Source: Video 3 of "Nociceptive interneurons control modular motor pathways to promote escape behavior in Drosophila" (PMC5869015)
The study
The authors examine a class of ventral nerve cord interneurons, called Down-and-Back (DnB) neurons, labelled by 412-Gal4, and ask how they relate to class IV (cIV) sensory neurons of the body wall and to escape behaviour.

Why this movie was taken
To record calcium in DnB neurons while a heat probe on the body wall (segments A5 to A7) is warmed from about 24 to 49 °C; in the full protocol it is then cooled. Third-instar larvae are partially dissected, exposing the nerve cord. 412-Gal4 drives the calcium sensor GCaMP6m; the line also labels a few other cells. The caption says recordings with and without cIV activity are included (silencing: R38A10-LexA driving tetanus toxin); probably shown one after the other, but order is unsure. Confocal stacks, 20x, 4 to 5 per second. Colour shows fluorescence intensity (bar 0 to 250, blue low, red high). Seconds and probe temperature are printed on top; the clock may restart between clips. Arrows mark cell body, axon and dendrites. No scale bar seen.

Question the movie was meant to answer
How does GCaMP fluorescence in these neurons behave as probe temperature changes, and does silencing cIV neurons make any difference?

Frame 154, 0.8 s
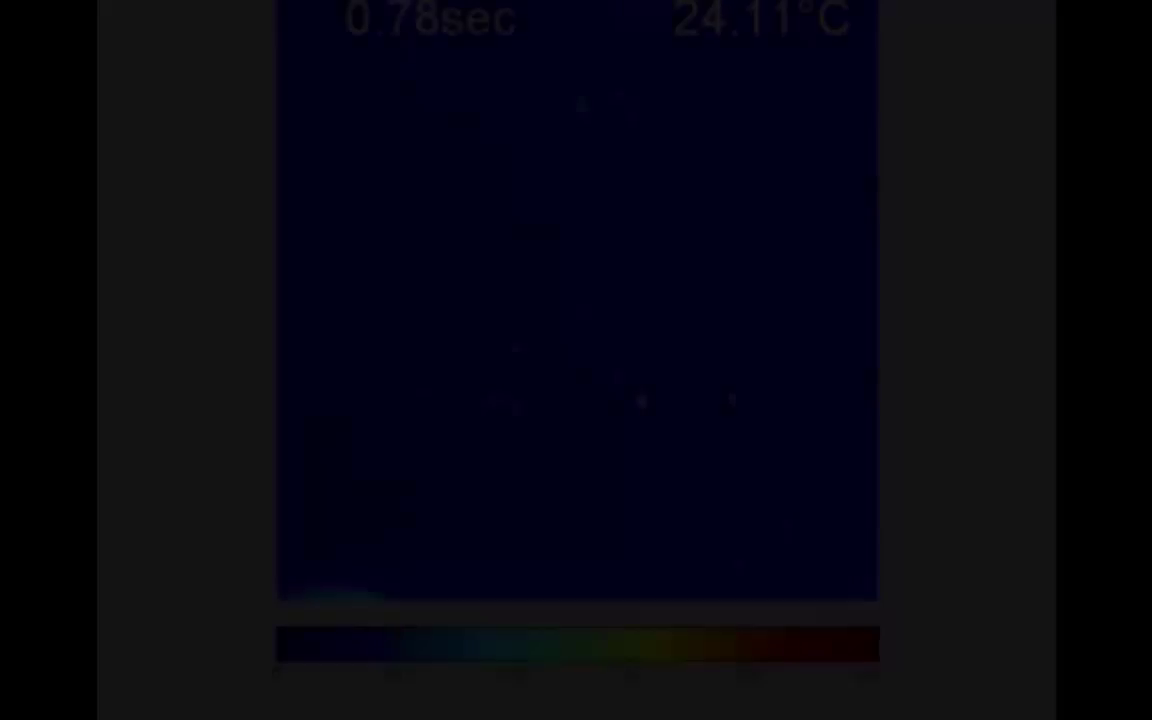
This is a pain pathway at rest. In the larval body wall, class IV sensory neurons spread dendrites under the epidermis and detect noxious heat. From other work, heat-sensitive channels such as Painless and TrpA1 help depolarize them, and their axons release transmitter in the ventral neuropil of the nerve cord. Strong activation makes a larva bend and roll away, usually once heat passes about 40 °C. DnB interneurons lie within the cord, and the experiment asks whether body-wall heat excites them through cIV output. GCaMP6m brightens as calcium binds it, so it follows calcium entering through voltage-gated channels and receptors, as a slower proxy for electrical activity. Tetanus toxin cleaves synaptobrevin: silenced cIV neurons may still sense heat but should hardly pass it on by synaptic vesicle release.

At 24.11 °C the probe is near room temperature, so cIV neurons should have little noxious drive to relay. Almost the whole cord sits at the bottom of the intensity scale, with a few faint specks and a weak patch at the field's edge that I cannot assign to DnB cells. The entire picture, scale bar included, is dimmed, probably by a fade-in, so this frame cannot set baseline calcium. Nor does it show whether cIV output is intact here.

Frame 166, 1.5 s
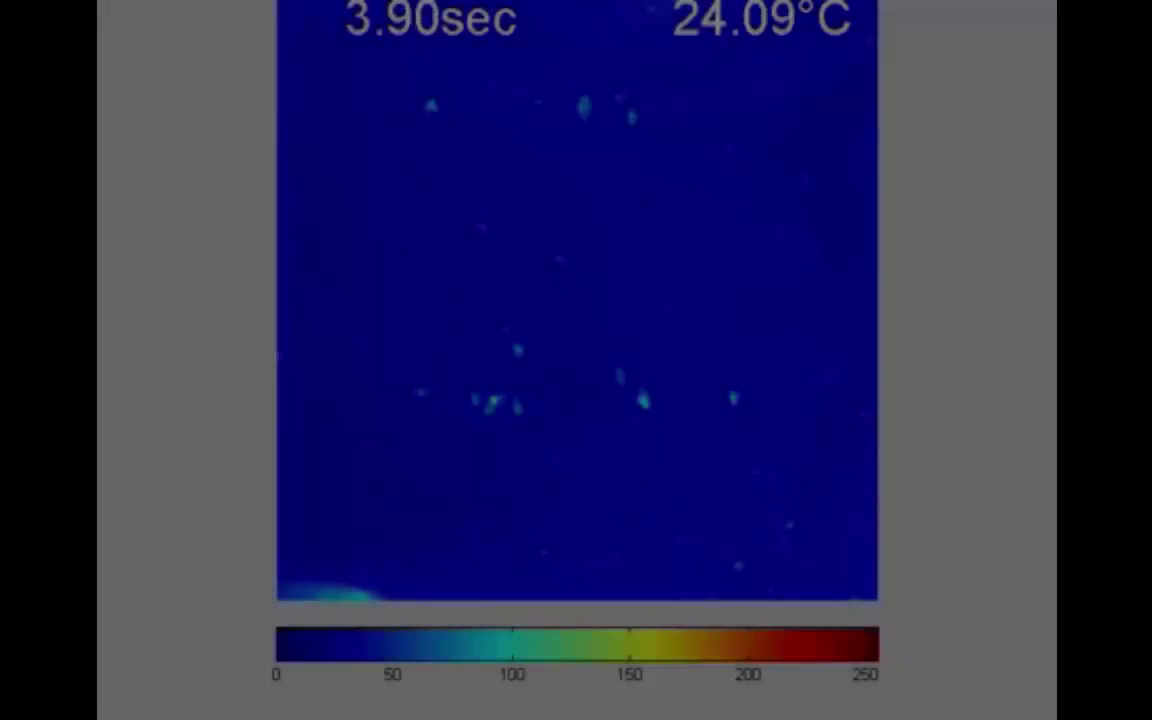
The DnB pathway is still in its unheated baseline: by the printed clock about 3 s have passed and the probe has stayed near 24.1 °C, so cIV neurons have received no new thermal drive to relay. The apparent brightening is the fade-in, since the scale bar and surround lighten with the cord, and it is not calcium entry.

Small, separate GCaMP-positive spots now stand out in two loose groups across the nerve cord. Compared with the equally dimmed scale bar, most read around 100 or less, against a background near the bottom. They probably mark cell bodies or neurite segments with enough sensor and resting calcium to be seen, while the finer arbor stays hidden because GCaMP6m is dim at low calcium. Without arrows, and with other cells in the 412-Gal4 line, I cannot tell which are DnB. Low resting signal fits either intact or silenced cIV output, so only warming can separate them.

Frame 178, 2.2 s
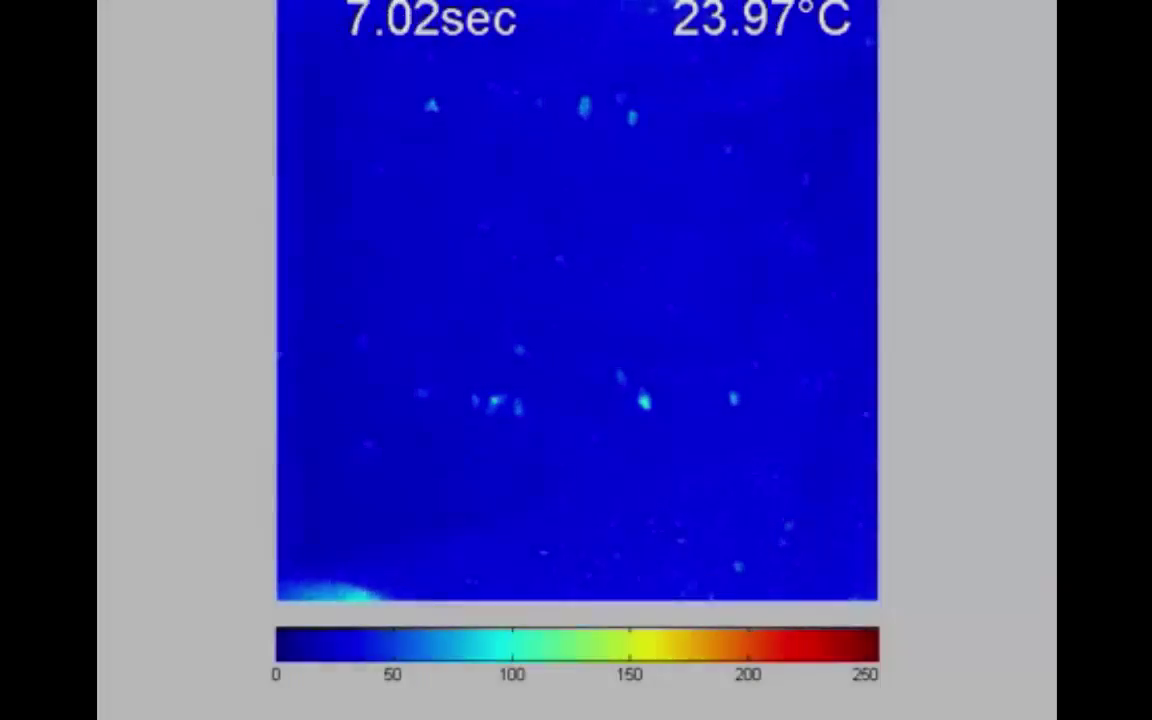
The labelled neurons stay in their resting state. The probe has drifted from 24.09 to 23.97 °C, so cIV neurons still receive no warming to relay. The same GCaMP-positive spots hold their places over these 3 s, and none brightens beyond the continuing fade-in, which lifts the scale bar equally. Most still read about 60 to 110, over a background of roughly 25 to 40.

The steadiness is useful because fictive motor rhythms can arise spontaneously in isolated larval cords, and a strong burst in these cells should leave a GCaMP6m signal lasting long enough to show between scans printed 0.78 s apart. None appears, although brief or weak firing could escape. Probably the cells rest with low calcium and little excitatory input. The stable positions also mean the cord is not shifting, so a later rise in these spots would be easier to read as calcium entry. Intact and silenced cIV output remain indistinguishable.

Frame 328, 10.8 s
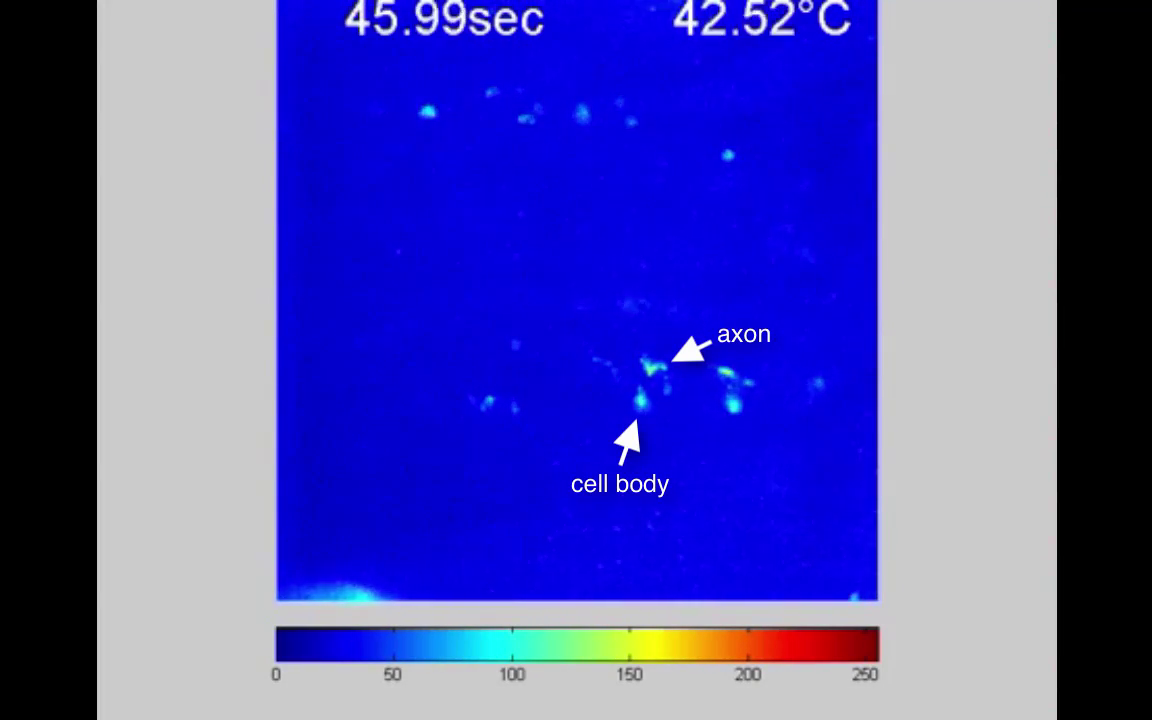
Some DnB neurons become active as heat approaches the noxious range. The arrowed soma and its neighbour gain nothing while the probe warms from 24 to 37 °C. The neighbour's process lights up first, faintly at 37.2 °C and to about 105 by 38.3 °C; the arrowed axon follows at about 39 °C, and by 42 °C they reach roughly 120 and 150. This late onset suits a nociceptive drive better than graded warmth sensing, probably cIV transmitter release depolarizing DnB cells; in other recordings cIV firing jumps near 40 °C (PMC4786431).

The arrowed soma stays near 100 while its axon brightens; the neighbouring soma reaches about 100.

Earlier, at harmless 25.6 and 31.1 °C, a cell cluster in the same row flared twice, from about 80 to 130 and 120, and a far cell rose with the first flare. These were not heat responses; spontaneous cord activity or focus change could explain them. The far group had faded by 37 °C and reappeared displaced, so the cord no longer holds still and focus may contribute.

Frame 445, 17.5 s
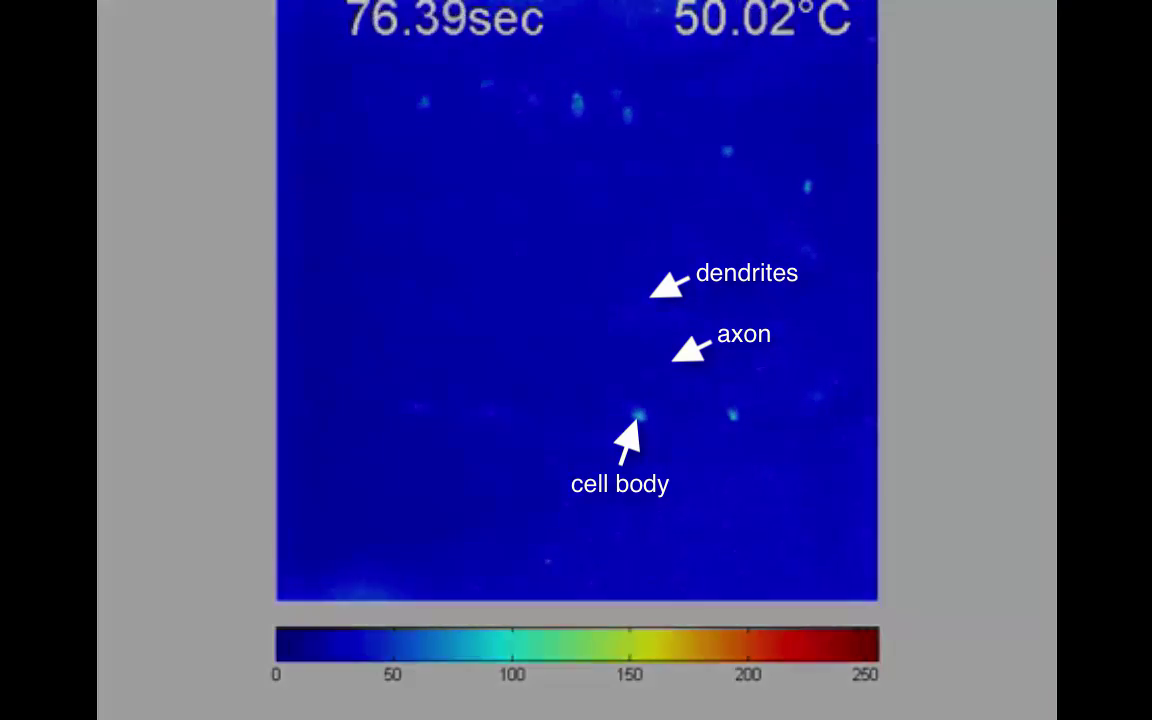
The DnB response spreads through the cells, peaks, then collapses while the probe is still heating. The neighbouring soma surges first, passing 150 at 43.9 °C, and both somata reach the top of the scale by 45.7 °C, so their true peaks are hidden. Weak signal marks the dendrites near 44 to 45 °C, and a third cell rises from about 40 to 110. The arrowed soma lags its axon, perhaps because calcium accumulates slowly in its larger volume.

The neighbour drops to about 120 by 47.9 °C. The arrowed soma stays high through 48.7 °C, falls to about 85 by 49.9 °C, dips near 57 at 50.3 °C and returns to about 80. Synaptic depression, inhibition or failing cIV drive could end the surge. The dip below resting level coincides with both cells shifting by about half a cell width, so movement through focus probably deepens it, but most of the fall came earlier. Far cells brighten at most modestly, one from about 65 to 105, and then hold near rest, which argues against general heat-dimming of GCaMP.

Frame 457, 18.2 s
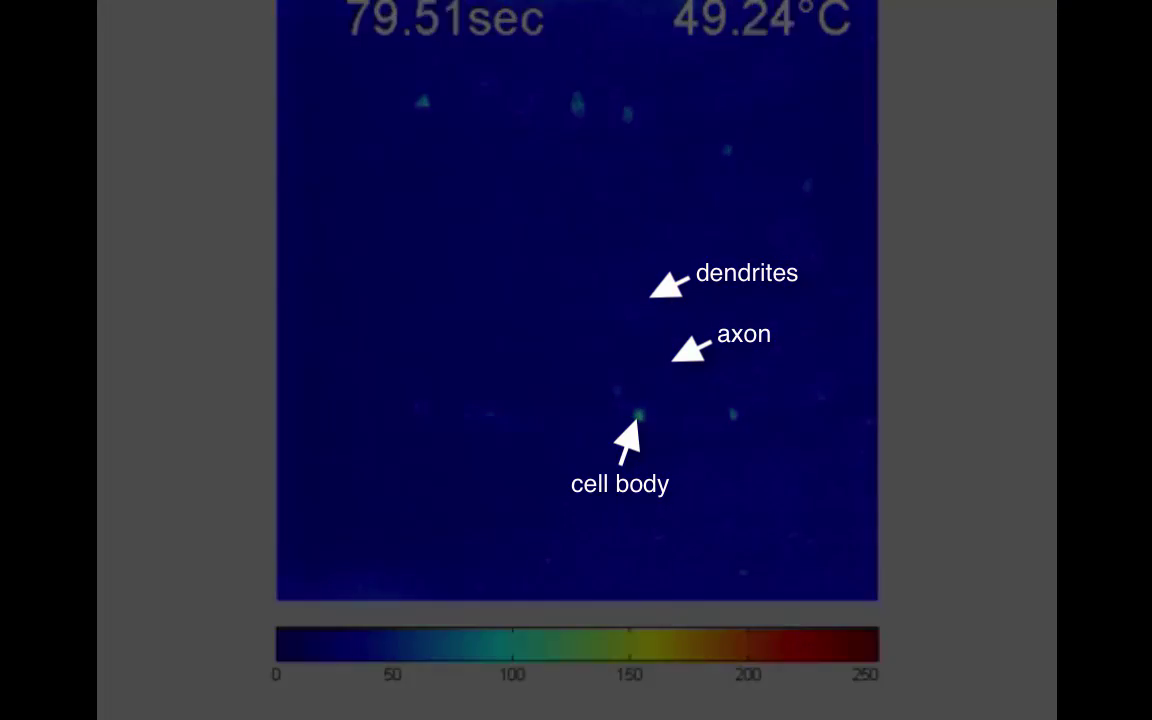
The DnB cells return to about their resting level as the probe passes its peak and starts to cool, from 50.02 to 49.24 °C in about 3 s. The heat is still well within the noxious range, so their surge ended before the stimulus was withdrawn. The arrowed soma recovers from about 80 to 110, near its unheated 100, and the neighbour holds near 75 to 80; this looks like the end of the brief dip after the cord shifted, not a second surge. The axon and dendrites remain lost in the background. The general dimming is the fade-out.

The far cells keep near-resting values, but the cluster in the responding row stays well below its own resting 80, at about 30 to 50. Unequal changes like these are easier to explain by cells leaving focus than by heat dimming GCaMP everywhere. Reduced cIV drive, synaptic depression or inhibition therefore remains likely for the collapse itself. The clip ends too early to show recovery at harmless temperature, and only silenced cIV neurons can test whether the surge needed their output.

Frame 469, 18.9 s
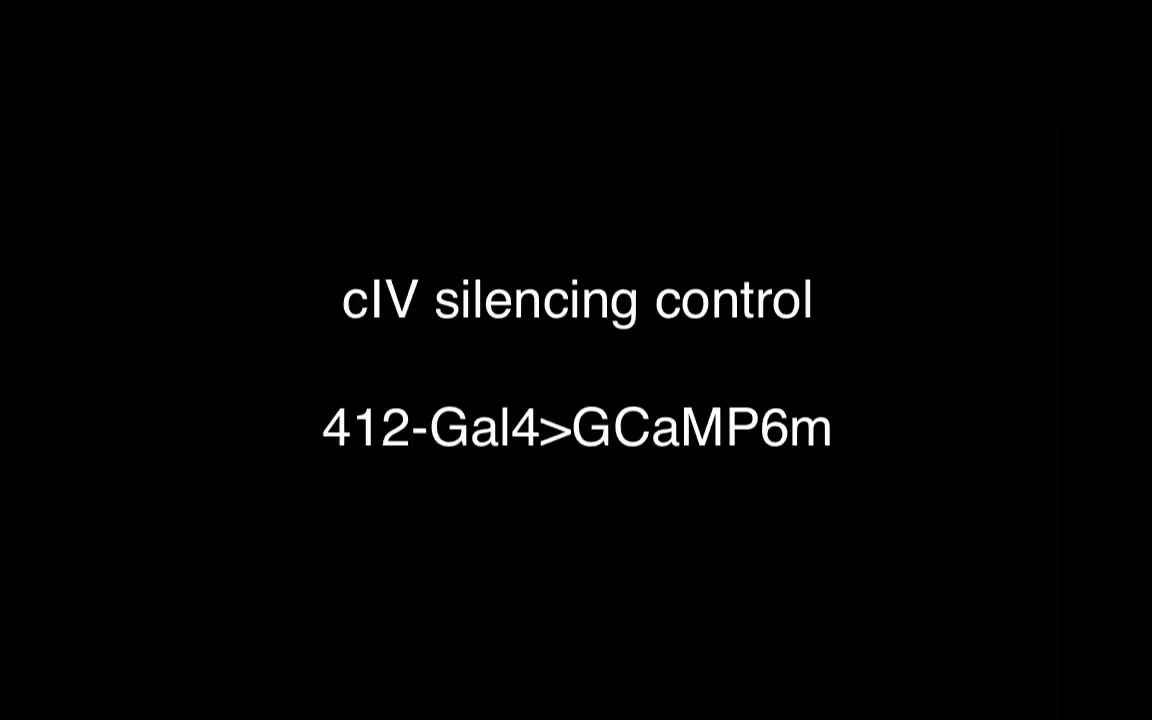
The DnB cells show no second calcium surge in the last seconds of this recording, as the probe cools from 49.24 to 48.56 °C. The arrowed soma and its neighbour still read near 100 against the equally dimmed scale bar until the fade-out hides them, and the axon and dendrites stay dark. Early cooling therefore triggers no visible rebound, but the cells are never followed back to a harmless temperature.

The title card now announces a "cIV silencing control" with genotype 412-Gal4>GCaMP6m. It lists no tetanus toxin, so the next larva probably has working cIV synapses and serves as the matched comparison for silencing. If so, its DnB cells should again gain calcium late, from about 38 °C upward, showing whether the surge and early collapse repeat in another animal. Dependence on cIV transmitter release stays untested until a toxin-expressing preparation appears.

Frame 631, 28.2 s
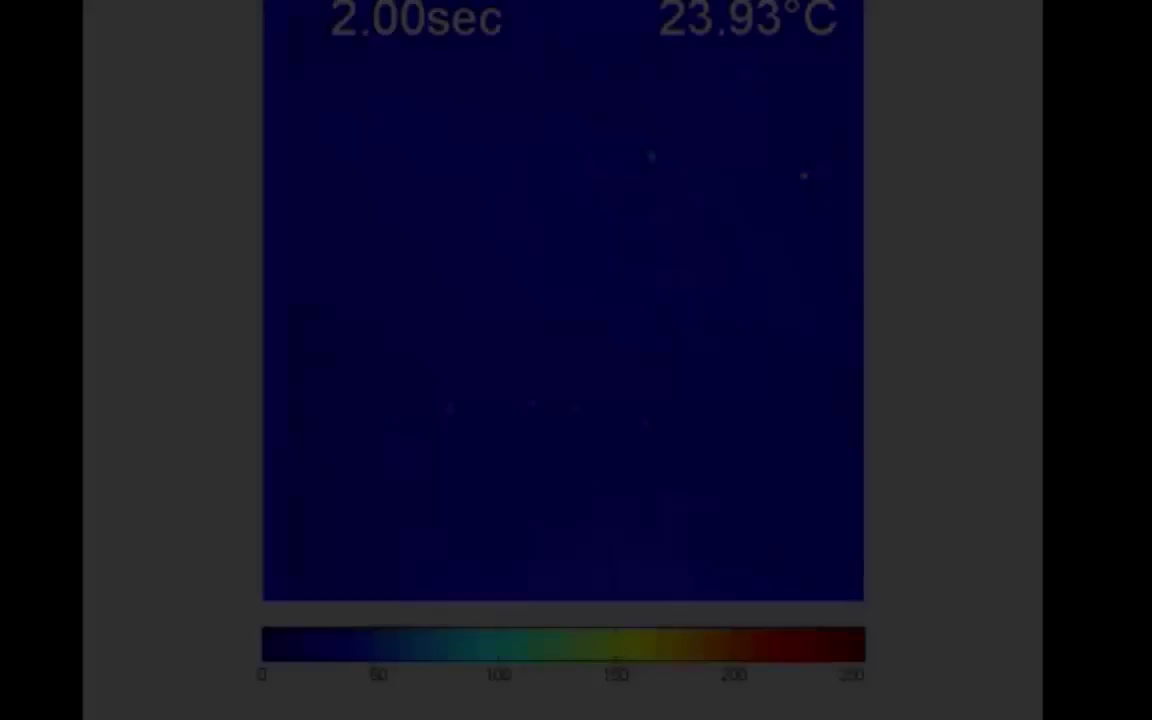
A new recording begins with the labelled neurons at rest. The clock has restarted at 2.00 s and the probe is at 23.93 °C, so cIV neurons should have almost no noxious drive to relay. Two small GCaMP-positive spots stand out on one side of the cord and a fainter row of about four on the other, with no visible axons or dendrites. They are probably cell bodies or neurite segments with enough sensor and resting calcium to show, but without arrows none can be assigned to DnB. The fade-in dims the scale bar too, so resting levels cannot be compared with the first larva.

This is probably the control announced on the card, with cIV transmission intact, although I cannot confirm that from cells at rest. If so, DnB calcium should again rise late, from about 38 °C; a flat response would mean that the first surge varies between animals or that cIV output is not intact here.

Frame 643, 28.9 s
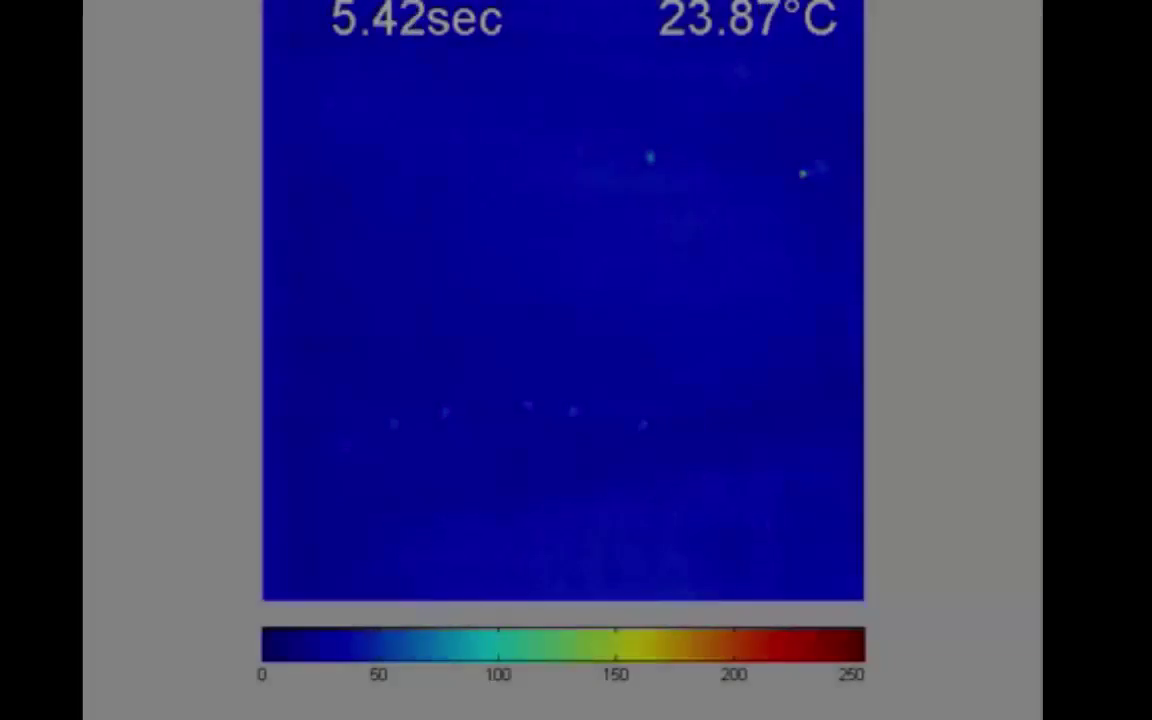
The labelled neurons remain at rest in this second larva: the probe stays near 23.9 °C over 3.4 s of printed clock, so cIV neurons gain no thermal drive to relay. The brightening is the fade-in, which lifts the scale bar equally. Against that bar, the two spots on one side read roughly 65 to 85, and those on the other about 40 to 50. No axons or dendrites rise above the background, and no spot flares as it might during a strong spontaneous burst.

The fainter row now shows five spots rather than about four, because the display is lighter. The two groups probably belong to opposite sides of the cord, as expected for cells repeated along its segments, but some may be other 412-Gal4 cells. Their unequal brightness could reflect sensor level, depth or resting calcium. This quiet baseline resembles the first larva's, and whether cIV output is intact remains untested until warming.

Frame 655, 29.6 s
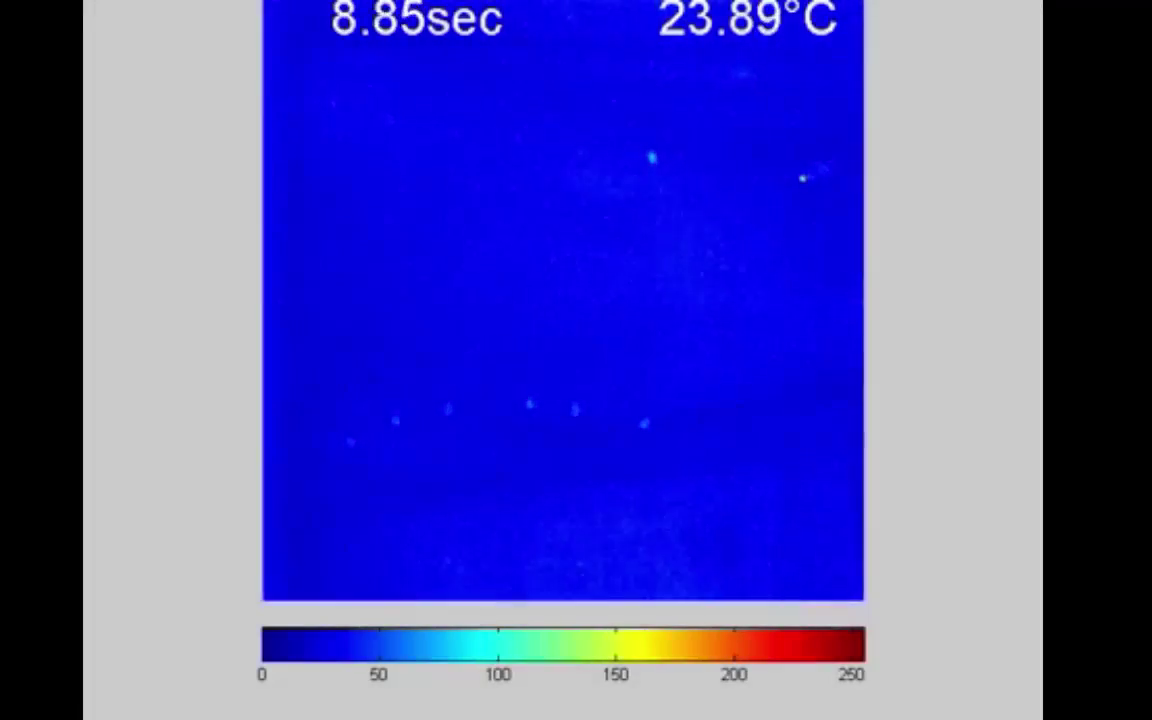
The labelled neurons are still at their unheated baseline, with the probe between 23.87 and 23.92 °C over another 3.4 s of printed clock. Judged against the equally lightening scale bar, the two brighter cells stay near 70 to 85 and the opposite row near 40 to 55. No axon or dendrite emerges, so this larva, like the first, shows no strong spontaneous burst before warming.

The row now resolves into six spots rather than five; the sixth was a faint smudge before, so better display or slight focus drift probably revealed it, not calcium entry. The spots are unevenly spaced, which weakens a simple reading of one cell per segment: some cells may lie out of focus, or other 412-Gal4 neurons may be mixed in. All spots shift only slightly, so a large rise during warming should be traceable. Whether cIV neurons can drive these cells is still untested here.

